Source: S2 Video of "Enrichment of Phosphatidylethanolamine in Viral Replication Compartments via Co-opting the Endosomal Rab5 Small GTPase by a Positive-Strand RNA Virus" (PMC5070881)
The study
The authors use yeast and Nicotiana benthamiana plants to test whether the small GTPase Rab5, a regulator of early endosomes, has a role in the replication of two plant RNA viruses, Tomato bushy stunt virus (TBSV) and Carnation Italian ringspot virus.

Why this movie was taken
It is the TBSV part of a live-imaging test in leaf cells of transgenic N. benthamiana expressing GFP-mTalin (green, binds actin filaments). The cells also express RFP-AtRab5B (red, Arabidopsis Rab5B, an endosomal protein) and p33-BFP (blue, the TBSV replication protein, used to mark the viral replication compartment). Confocal microscopy. Four panels show the same field: top left, red and blue; top right, red only; bottom left, all three colours; bottom right, blue only. The printed clock runs from 1 min 54.6 s to 5 min 43.7 s over 49 frames, about 4.8 s apart if evenly spaced. Scale bar 20 µm.

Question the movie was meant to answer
How do Rab5B-labelled structures behave over time, and how do their positions relate to actin filaments and to p33?

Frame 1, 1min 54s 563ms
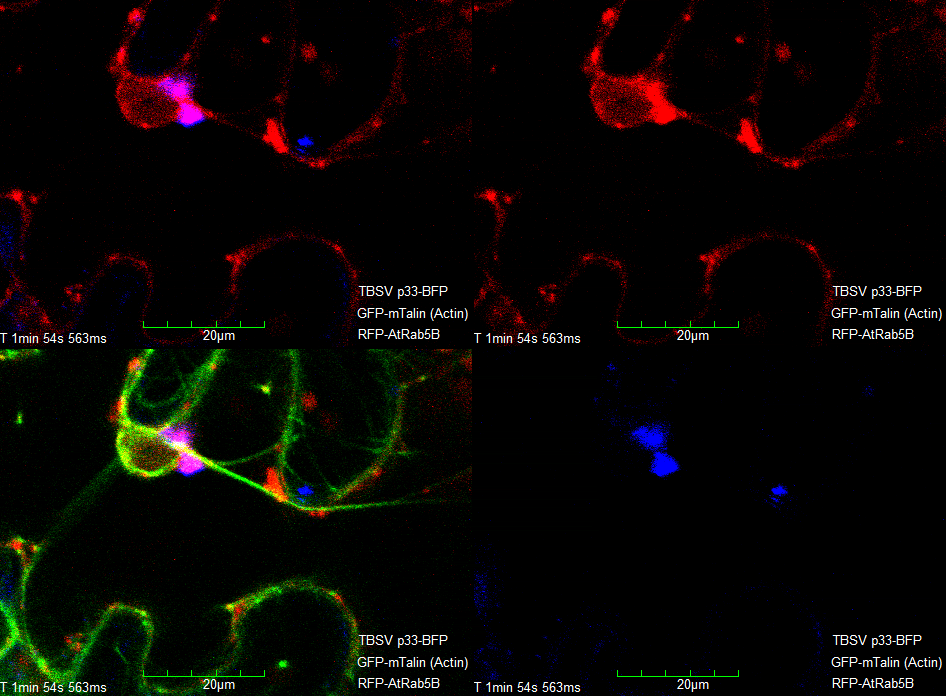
These are leaf epidermal cells, whose large vacuoles press the cytoplasm into a thin layer along the lobed walls and into strands crossing the cell. Actin bundles run through both, and in plant cells myosins moving on such bundles normally drive streaming and carry organelles. Rab5, when GTP-bound, sits on endosomal membranes and recruits effectors for tethering and fusion. TBSV p33 is known from other work to gather host membranes, typically peroxisomal, into replication compartments. The experiment asks whether Rab5B membranes travel along actin and whether they join p33.

At this moment p33 is already concentrated in two masses, each roughly 4–5 µm across, beside a rounded, actin-caged body that is probably the nucleus. Rab5B is strongly enriched in both, so the compartment has apparently gathered Rab5B before filming began; at this resolution, overlap cannot prove a shared membrane. A thick actin cable passes between the masses and leads to a large Rab5B cluster with little p33. Near that cluster, a small p33 patch has little Rab5B, so the association is not universal. Smaller Rab5B puncta, probably ordinary endosomes, dot the actin-rich cortical cytoplasm. The diffuse signal within the nucleus-like body may be Rab5B fusion not bound to membranes. Movement cannot be judged from one frame.

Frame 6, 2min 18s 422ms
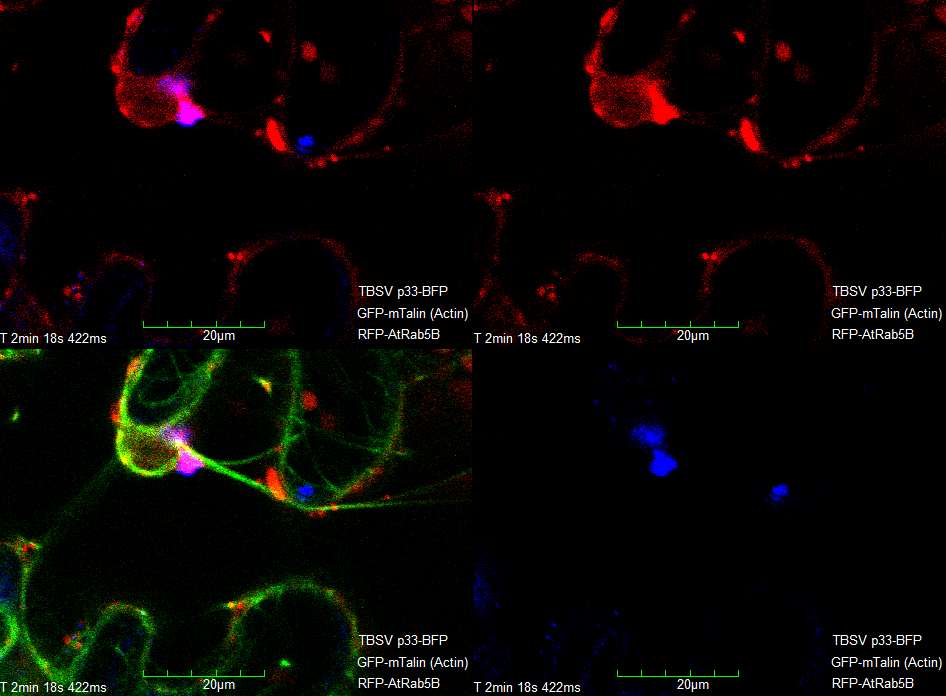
Two populations of Rab5B membrane behave differently over these 24 s: the large assemblies stay anchored while small endosome-like puncta travel. On the fine actin strand beyond the cable's bend, two puncta run one behind the other toward the bend. The leader first creeps at 0.3 µm/s or less, then covers about 12 µm in the last two intervals (1.2–1.4 µm/s) and reaches the actin near the bend, with the follower about 9 µm behind. Organelles and carrier vesicles in this leaf tissue average 0.6–1.5 µm/s, as do inert particles carried by streaming (PMC4591342), so myosin pulling on the endosome and bulk flow along the strand both fit.

The lower p33 mass beside the probable nucleus, the large Rab5B cluster at the far end of the cable, and the Rab5B-poor p33 patch all move less than about 1 µm. The thick actin cable also persists, so these bodies are probably tethered to, or caged by, the cytoskeleton, or are simply too bulky to be carried.

Along the lobed wall below, one blurred Rab5B patch resolves into two adjacent puncta on actin-rich cortex; separation or a slight focus shift could explain this. In the upper p33 mass, Rab5B now occupies a narrower strip toward the cable, perhaps through redistribution or a change in focus. No punctum is seen joining p33.

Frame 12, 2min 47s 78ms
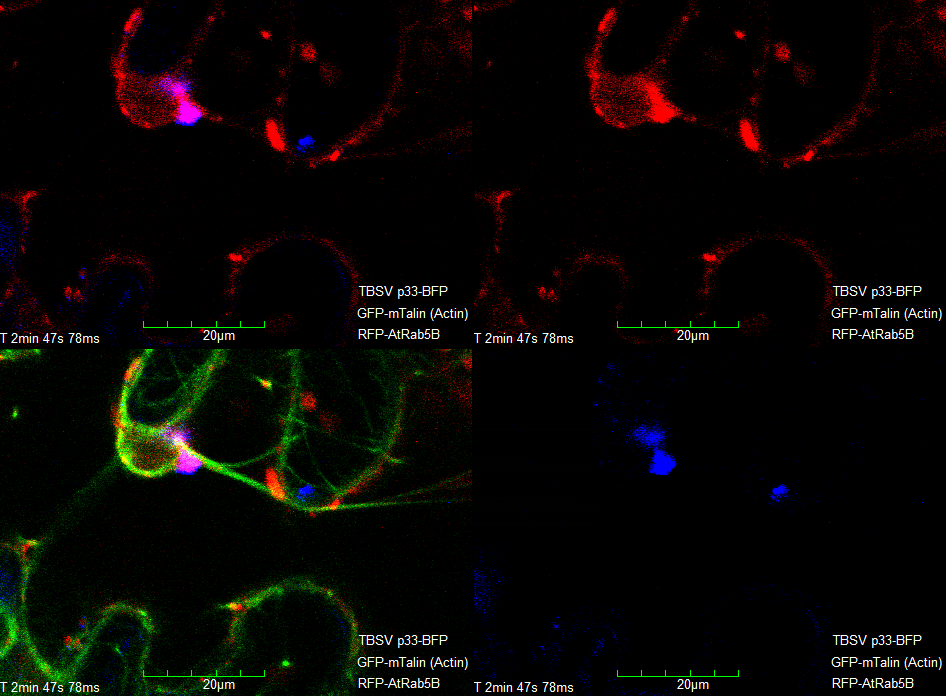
Small Rab5B endosomes arrive one after another at the cable's bend along the fine actin strand beyond it. The follower seen earlier reaches the bend first, and two more puncta then appear on the strand and come in at up to about 2 µm/s. The scattered puncta there become one compact patch as these bodies arrive, so the patch is built at least partly by delivery. Whether the membranes fuse or only cluster is not resolved. All the runs go toward the bend, as either streaming or myosins on bundles of one polarity would give.

Rab5B endosomes also appear on the strand linking the lower p33 mass to the large Rab5B cluster, so Rab5B membrane is using the same actin-lined corridor that borders the replication compartment. A punctum beside the Rab5B cluster is gone one interval later, when another appears nearer p33. If they are the same endosome, it covered roughly 5–6 µm in 4.8 s, about 1 µm/s. Puncta then recur within a few micrometres of the p33 mass, but none is seen entering it.

The cortical pair in the lower cell stays together, which weakens the idea that it was separating. The p33 masses, the Rab5B cluster and the cable barely move, so traffic passes along a stable scaffold.

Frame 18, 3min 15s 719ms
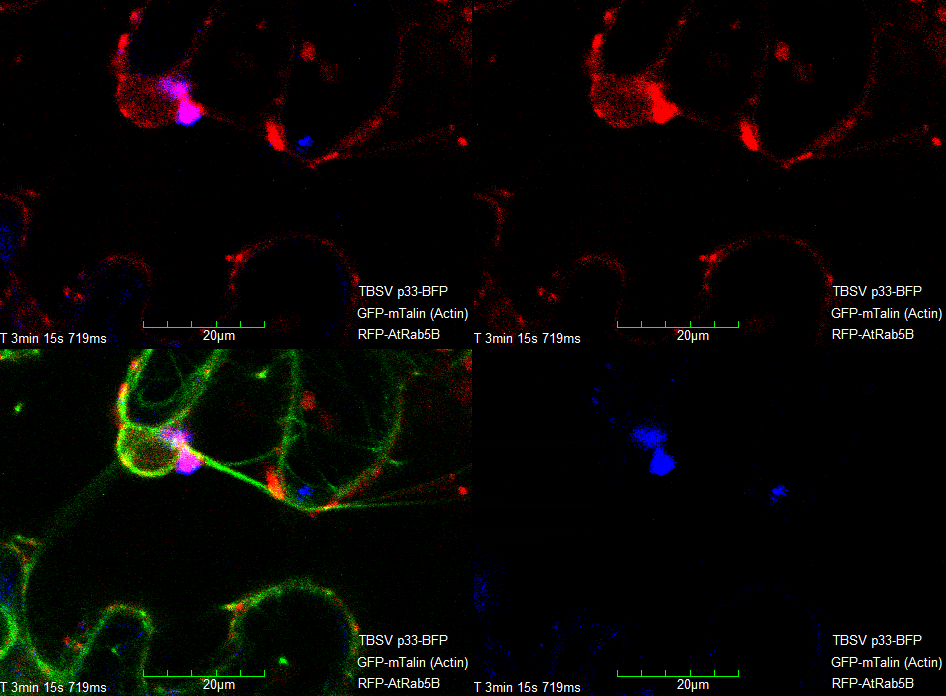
Small Rab5B endosomes keep running along actin-rich cytoplasm while the replication compartment stays put, so mobile and anchored Rab5B membrane remain separate populations. Another small punctum runs down the fine strand toward the bend at about 1.6, then 1.0 µm/s, before it fades near the bend. The compact patch there spreads into a streak along the bundles. This weakens the idea that its puncta had fused and fits loose clustering. On the wall leading to the probable nucleus, an elongated Rab5B patch becomes several smaller puncta, perhaps by dispersal along cortical actin.

Late in the interval, two endosomes enter from the edge of the field, one on each of two fine strands that converge toward the bend. The smaller one, first to appear, creeps inward about 3 µm in 9.6 s; the larger, brighter one then moves about 1.5 µm in one 4.8 s step. Both go at roughly 0.3 µm/s, compatible with slow myosin-driven transport or streaming. At about the same time, the isolated actin spot within the upper cell loses its Rab5B but keeps its actin, so the association can be transient, although the endosome may simply have left focus.

Both p33 masses keep their Rab5B, the small p33 patch remains Rab5B-poor, and no punctum is seen joining p33.

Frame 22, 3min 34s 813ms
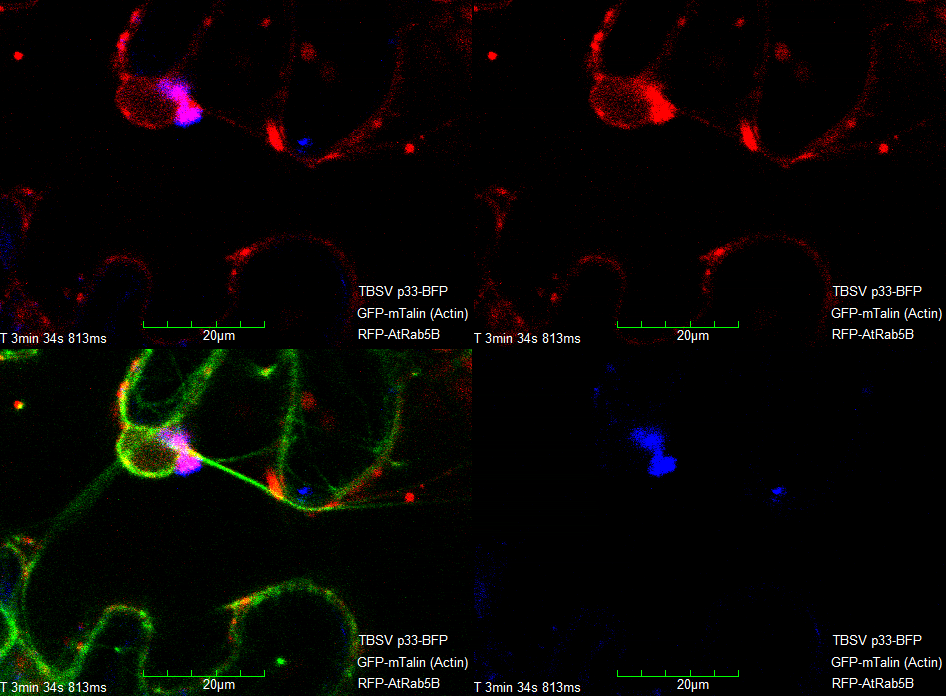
The bright Rab5B endosome that entered from the edge of the field makes a slow, sustained run, advancing in every interval toward the cable's bend and covering about 9 µm in 19 s (0.35–0.6 µm/s). A smaller endosome on the neighbouring fine strand creeps the same way in parallel, about 5 µm over the same time (roughly 0.3 µm/s). Both are several times slower than the earlier runs on this strand, so speed here varies between endosomes or over time. Two neighbours moving together fits streaming in the strands, but myosins on the two thin bundles would look much the same; faint actin beside them cannot distinguish these. Both remain well short of the p33 patch.

Rab5B also returns to the isolated actin spot in the upper cell and appears on another, far from p33 on the opposite side of the nucleus-like body, where it persists into the following frames. Repeated occupancy suggests endosomes visit these actin sites, though focal drift remains possible.

On the lower lobed wall, the Rab5B pair draws into one elongated patch. The p33 masses keep their Rab5B and barely move, with no visible docking.

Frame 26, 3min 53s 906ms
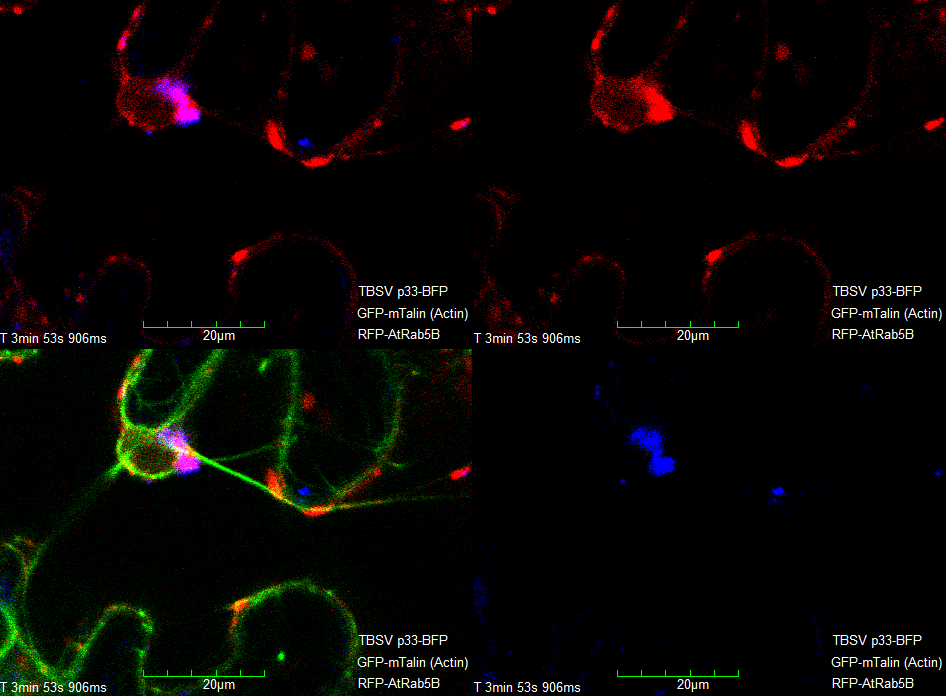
The endosome on the fine actin strand speeds up, then stops at the cable's bend. It covers about 14 µm in 10 s (1.3–1.7 µm/s, up from 0.35–0.6), then barely moves. The smaller endosome probably follows it in, and the bodies end as one elongated patch. The fast run and halt fit myosin-driven transport or streaming along the strand, then capture where bundles converge. Clustering or fusion could form the patch, which stays about 3–4 µm from the Rab5B-poor p33 patch.

Another Rab5B body now enters near this strand carrying a small p33 spot, the first hint of mobile Rab5B membrane bearing viral protein. One frame cannot establish co-transport. A p33 dot also appears beneath the nucleus-like body.

The isolated actin spot loses Rab5B again. On the far side of the nucleus-like body, the Rab5B body that had sat on an actin spot probably moves about 5.5 µm in one interval (about 1.1 µm/s) to the actin-rich cytoplasm at the cell edge and stays there, so it seems to have left by transport. The lower-wall Rab5B patch compacts, and the p33 masses stay anchored, with no visible docking.

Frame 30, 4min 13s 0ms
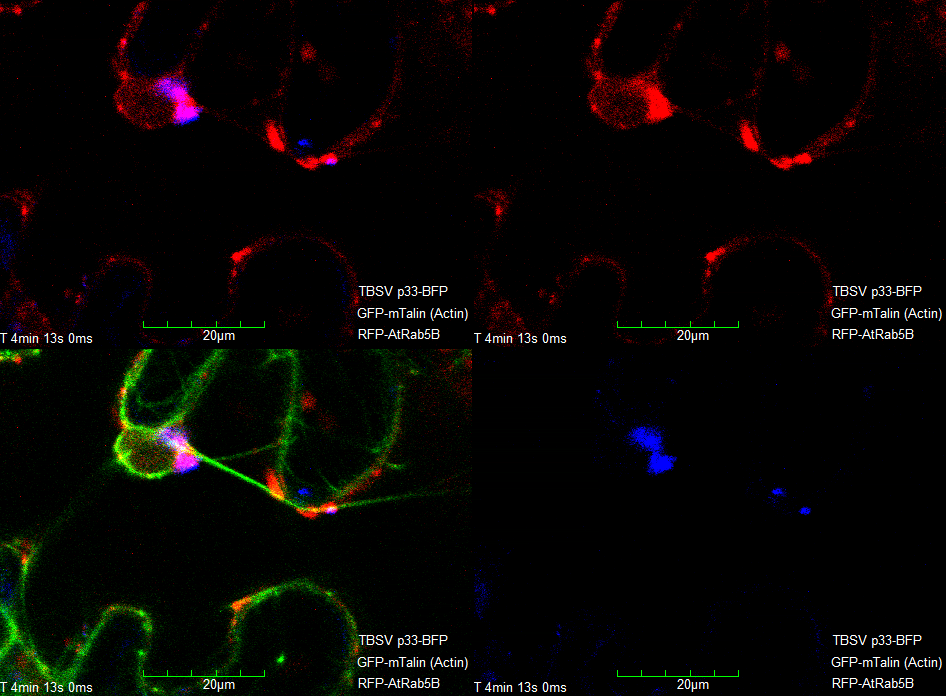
A single moving body carries Rab5B and p33 together, which turns the earlier one-frame hint into good evidence for co-transport. The pair enters along the actin strand and keeps company in every frame for about 23 µm in 19 s, accelerating from roughly 1.1 to 1.7 µm/s before slowing to about 0.5 µm/s at the cable's bend. Myosin-driven transport or streaming along the strand could both give this run; several endosomes have already braked there, so converging bundles probably form a capture site.

The p33 spot trails Rab5B while moving and nearly coincides once slowed, so the offset may be a lag between channels rather than separate membranes. The cargo could be a small replication compartment or an endosome bearing p33.

It stops against the Rab5B patch but remains distinct, with no fusion seen, and lies about 5 µm from the Rab5B-poor p33 patch. The p33 dot beneath the nucleus-like body disappears, while the large masses stay anchored.

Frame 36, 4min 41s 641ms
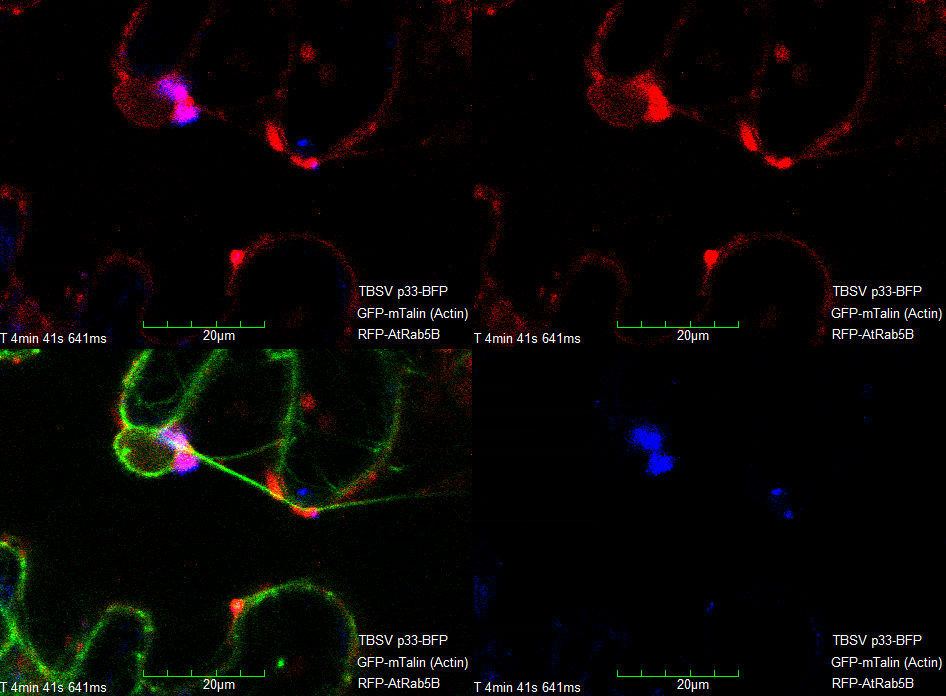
The p33-bearing body is now being drawn into the Rab5B patch at the cable's bend, consistent with the capture proposed earlier. After a brief pause, its p33 spot creeps inward about 2.5–3 µm over the interval, roughly 0.1 µm/s, while the two Rab5B lobes shorten into one compact body. At this speed, tethering or local actin rearrangement is more likely than another streaming run. The lobes may have fused, but p33 stays at one end, so mixing is not shown. The pair is still about 4 µm from the Rab5B-poor p33 patch.

On the lower lobed wall, the Rab5B patch first shrinks, then becomes a bright, rounded body in the last two frames, suggesting arrival or clustering. A faint p33 spot coincides with it in both of those frames. The larger Rab5B cluster stays p33-free, as does this wall patch while equally bright in Rab5B earlier, making simple bleed-through unlikely, but two frames cannot establish recruitment.

The fine actin strand running from the nucleus-like body toward the neighbouring wall fades, through remodelling or focus change, while the thick cable and large p33 masses remain anchored.

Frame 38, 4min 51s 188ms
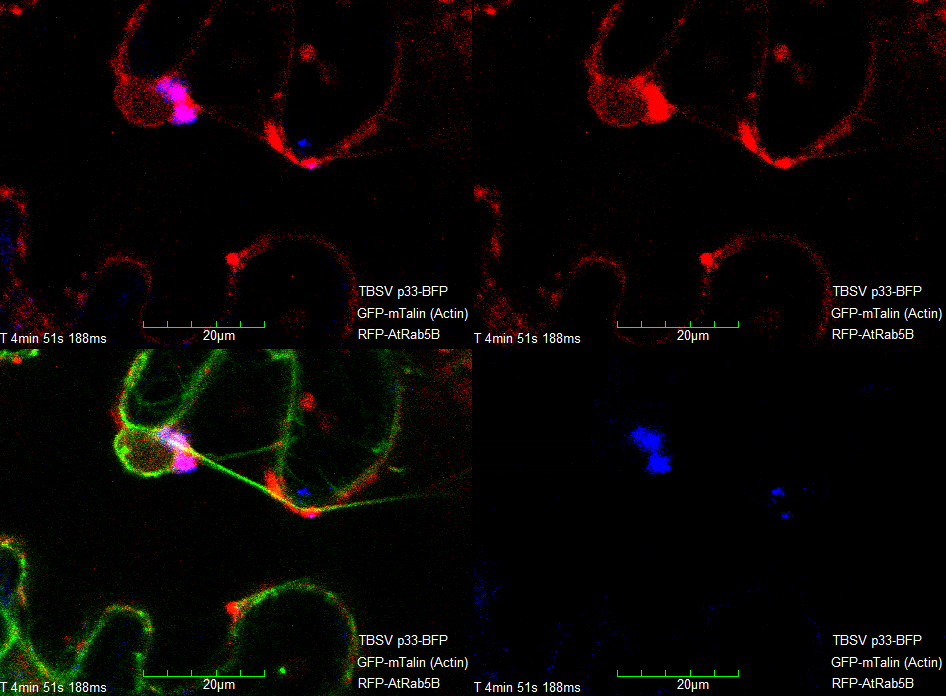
The captured p33-bearing body is settling deeper into the Rab5B patch at the cable's bend. Its p33 spot holds still for one interval, then shifts only about 0.5 µm, so it now lies inside the Rab5B signal rather than at its end. That is closer to what merging would give, but a small reorientation of two tethered membranes, or overlap in depth, would look the same. The Rab5B-poor p33 patch nearby still gains no obvious Rab5B.

The patch now extends along the cable until it bridges the gap to the large Rab5B cluster. Its near edge had already been creeping that way, and it is this edge that advances while the cluster stays put, so membrane is probably being drawn from the bend toward the cluster. The whole field also brightens in Rab5B at once, by about a third in the nucleus-like body, without any rise in actin signal; a change in detection probably exaggerates the bridge.

On the lower wall, the rounded Rab5B body stays compact and slides just under 1 µm. Its faint p33 spot persists for one interval, then dims, so any association there may be brief. The large p33 masses keep their Rab5B and stay anchored.

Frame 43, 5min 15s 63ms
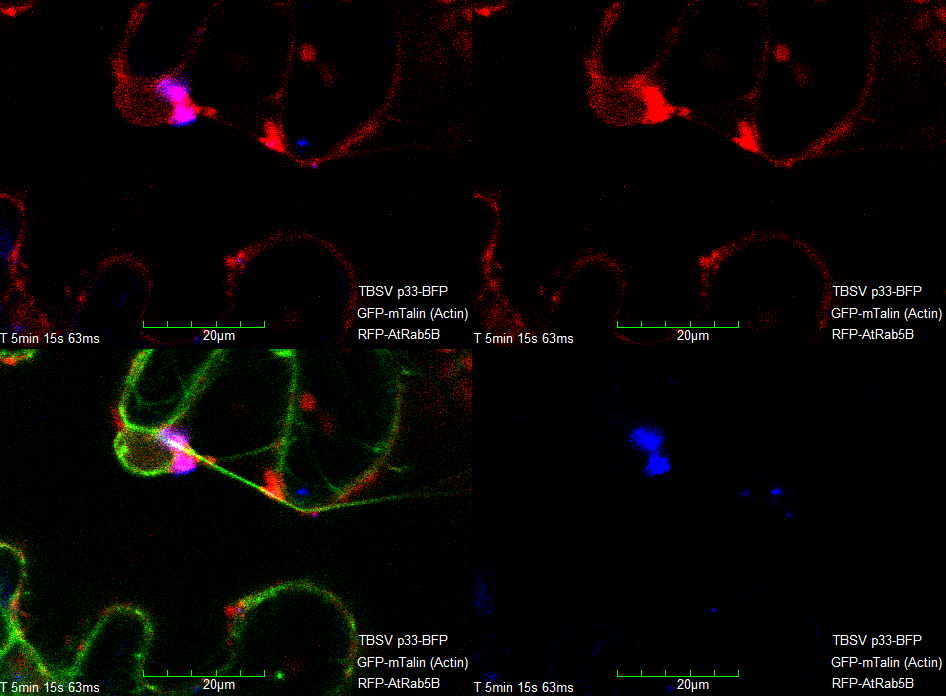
The captured assembly at the cable's bend comes apart, so the merging suggested earlier had not fused it into one stable body. Its p33 spot separates into two within one interval, about 3.5 µm apart. One part stays at the bend with only weak Rab5B. The other, at least as bright in most frames, rides with most of the Rab5B membrane along the cable and ends within the large Rab5B cluster, on the side toward the probable nucleus. It travels about 7.5 µm in 24 s, averaging 0.3 µm/s, with the last step about 0.7 µm/s. Tethered bodies pulled apart along actin, or fission of a shared membrane, could explain this.

Meanwhile a Rab5B punctum without clear p33 buds out beside the cluster toward the probable nucleus. One interval later, a similar punctum abuts the lower p33 mass and stays for the next frame. If they are the same endosome, it covered about 8 µm at 1.7 µm/s, fitting actin-based delivery. This is the first apparent docking, though no membrane is seen entering.

On the lower wall, the rounded Rab5B body resolves into separate puncta, favouring clustering over fusion. A faint p33 spot reappears there in the last two frames.

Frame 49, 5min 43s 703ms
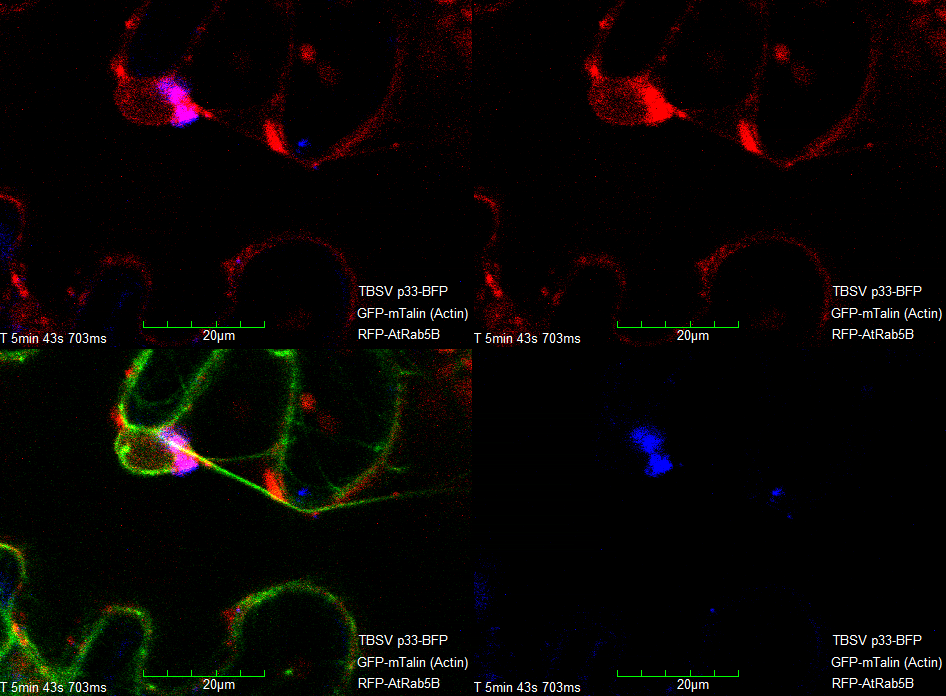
A Rab5B endosome carrying p33 now travels down the actin cable to the replication compartment, the most direct sign here of delivery. The p33 spot leaves the large Rab5B cluster, appears one interval later midway along the cable at the leading end of a Rab5B punctum, and the next interval lies near the lower p33 mass. That is about 10 µm in 9.5 s, 1.0–1.1 µm/s, before it slows to about 0.2 µm/s. Its Rab5B joins the punctum already docked there to make one elongated body. This shortens to a tapered tail against the mass and lasts to the end, with a faint p33 spot still in it about 1 µm from the mass. The contact therefore lasts, but the p33 spot stays distinct, so fusion or transfer into the compartment is not shown. Placement fits other work in which the largest TBSV replication sites form where actin cables meet (PMC4749184).

The cluster compacts into a rod, free of p33 once its p33-bearing part has left. The other p33 spot persists at the bend. On the lower wall, the Rab5B puncta disperse along cortical actin while the faint p33 spot there holds the same place in every frame. p33 can thus outlast a concentration of Rab5B at a site. The p33 masses end the movie anchored and Rab5B-rich.

